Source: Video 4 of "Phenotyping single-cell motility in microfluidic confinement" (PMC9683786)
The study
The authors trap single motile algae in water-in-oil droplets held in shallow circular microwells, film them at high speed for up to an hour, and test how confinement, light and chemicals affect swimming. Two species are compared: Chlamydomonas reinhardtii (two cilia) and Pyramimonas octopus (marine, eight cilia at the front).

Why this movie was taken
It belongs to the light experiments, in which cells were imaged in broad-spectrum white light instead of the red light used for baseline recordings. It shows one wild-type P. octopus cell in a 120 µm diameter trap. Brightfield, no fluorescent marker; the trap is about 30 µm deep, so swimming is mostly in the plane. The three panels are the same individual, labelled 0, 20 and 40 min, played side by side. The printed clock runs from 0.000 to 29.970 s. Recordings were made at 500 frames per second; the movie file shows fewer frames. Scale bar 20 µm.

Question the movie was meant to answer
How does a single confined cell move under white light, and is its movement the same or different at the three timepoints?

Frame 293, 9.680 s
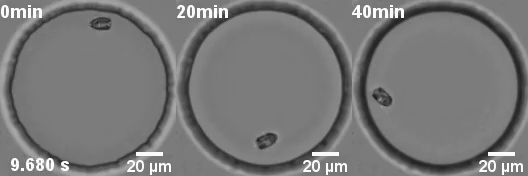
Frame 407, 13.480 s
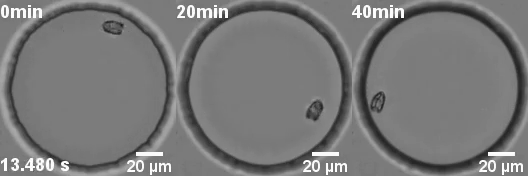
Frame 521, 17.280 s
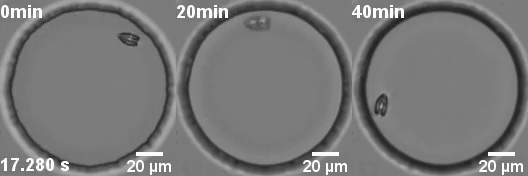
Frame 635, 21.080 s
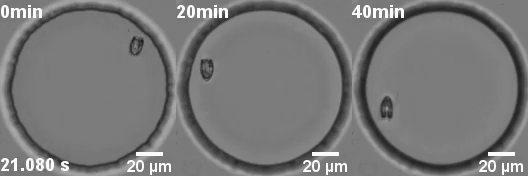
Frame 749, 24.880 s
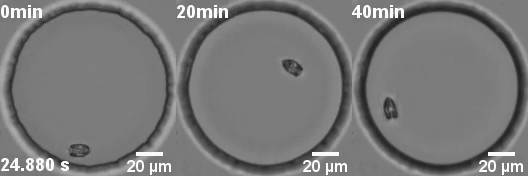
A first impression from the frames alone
A stalled cell keeps turning the same way for about 20 s, ever more slowly. From about 10 s to the end, the notched front swings in one rotational sense: toward the wall, along it, then away from it. About 120° is covered by 13.5 s, and only a few tens of degrees in the next 16 s. At this scale inertia vanishes almost instantly, so a decaying turn needs a decaying drive. Inference: cilia may shut down unevenly, leaving a few weakly active on one side. A slow 'idling' or asymmetric quiescence state is not among the three described behaviours. Alternatives are elastic relaxation of cilia caught on the wall, or droplet flow.

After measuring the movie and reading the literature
One stalled alga turns slowly for seconds
In one recording, an eight-cilia alga that had almost stopped swung its front end round for about four seconds, paused, then turned a little more; the likely cause, not seen directly, is a known habit of switching off its cilia a few at a time.

Nothing here shows what the cilia did. They cannot be resolved in this compressed file, and the motion maps meant to reveal them were inconclusive. No tracer particles are available to test flow. What follows is about the body of one Pyramimonas octopus cell in one event.

In the 40 min panel the cell stalls beside the left wall at about 10 s. Three angle measurements agree that it then turns about 145 degrees counter-clockwise by the end, and the notched front can be followed by eye. The first reader described one turn fading over 20 s. Instead, about 113 degrees are turned by 14 s at 20-54 degrees per second, the angle then holds for four to five seconds, and about 35 degrees follow at 2-5 degrees per second. The cell also slides along the wall, then drifts 12 um inward and out of focus; this drift continues through the pause.

How unusual is it? Of 13 usable slow windows in Videos 2 and 4, two turned more than 20 degrees. The other 11 turned 16 degrees or less, in both senses, at up to 3.4 degrees per second. The first bout is therefore exceptional, while the second mostly overlaps ordinary stops. The second large turn, in red light, is only a partial match: that cell creeps 33 um along the wall, briefly exceeds the stop threshold, and shows no nearby pivot.

During the first bout the body turns about a point 5.6 um behind its centre; an anchored front fits ten times worse. This agrees with a sideways push from the ciliated front and argues against cilia stuck to the wall. The same cell was still in the same droplet seconds earlier, which argues against steady flow. The second bout may well be passive drift.

The proposed cause is already published for this species: runs end as subsets of flagella switch off in sequence, creating a torque imbalance and rising curvature, with a 640 ms relaxation (PMC7616082). The source paper plots speed tapering into stops, but defines stops by speed and does not measure body angle. What remains new is one longer example with a pause. I read the first bout as a prolonged case of known shutdown, about 65% likely, and see no support for a fourth behaviour. Body-angle tracking and visible cilia in the original 500 fps recordings would decide.

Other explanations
Passive settling or sliding on the curved droplet surface: for, inward drift and defocus, continuing through the pause; against, does not readily give 20-54 deg/s. About 8% for the first bout; about 50% for the second together with ordinary creep. | Slow wall-following swimming: for, the first bout slides along the wall at 2-4 um/s and the Video 2 event is mainly this; against, the first-bout pivot lies within about one body length. About 15% for the first bout, and it overlaps the favoured cause. | Elastic release of cilia caught on the wall: for, front beside the wall at 10-14 s; against, a front pivot fits ten times worse. This rejects an anchored front, not every elastic push. About 7%. | Droplet flow: no tracers, so untested directly; against, same cell still at 0-3.7 s and outline unmoved. About 5%. | Rotational Brownian motion: my estimate (not a tool output) is about 7 deg rms in 10 s; too small for the first bout, could contribute to the second. Under 2% for the first. | Roll or focus artefact of the 2D angle: three methods and the visible notch agree. Under 5%. | White-light damage lengthening shutdown: untested with one cell.

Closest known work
PMC7616082 (opened), nearest: same species and the same mechanism as the first reader inferred - runs end by deactivating subsets of flagella, with torque imbalance and increasing curvature. Differs: shown for swimming tracks with a 640 ms relaxation; stops have negligible body motion. Left as new: one event with about 4 s of body turning below 5 um/s, a pause and a weaker second bout. Its Supplemental Material was not available, so it may already show this. PMC9683786 (source, opened): tapering speed into stops plotted; body turning not reported. PMC9068220 (search result only, not opened): turning by two flagella in zoospores.

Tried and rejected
Single decay: misses the pause. Front as pivot: rejected for both bouts. Video 2 as a clean repeat: withdrawn after the pivot and speed test. Second bout as distinctive: withdrawn after the census. Variance and high-gain maps for cilia: inconclusive. Pivot in the pause: meaningless, as only 1 deg was turned. A Video 5 'stop' with aspect 7 was a false object. About 30 deg registration steps at some stop onsets reach the search limit and were not counted. The 'started inside clip' label in a check is wrong for the four windows beginning at 0.7 s and was not used.

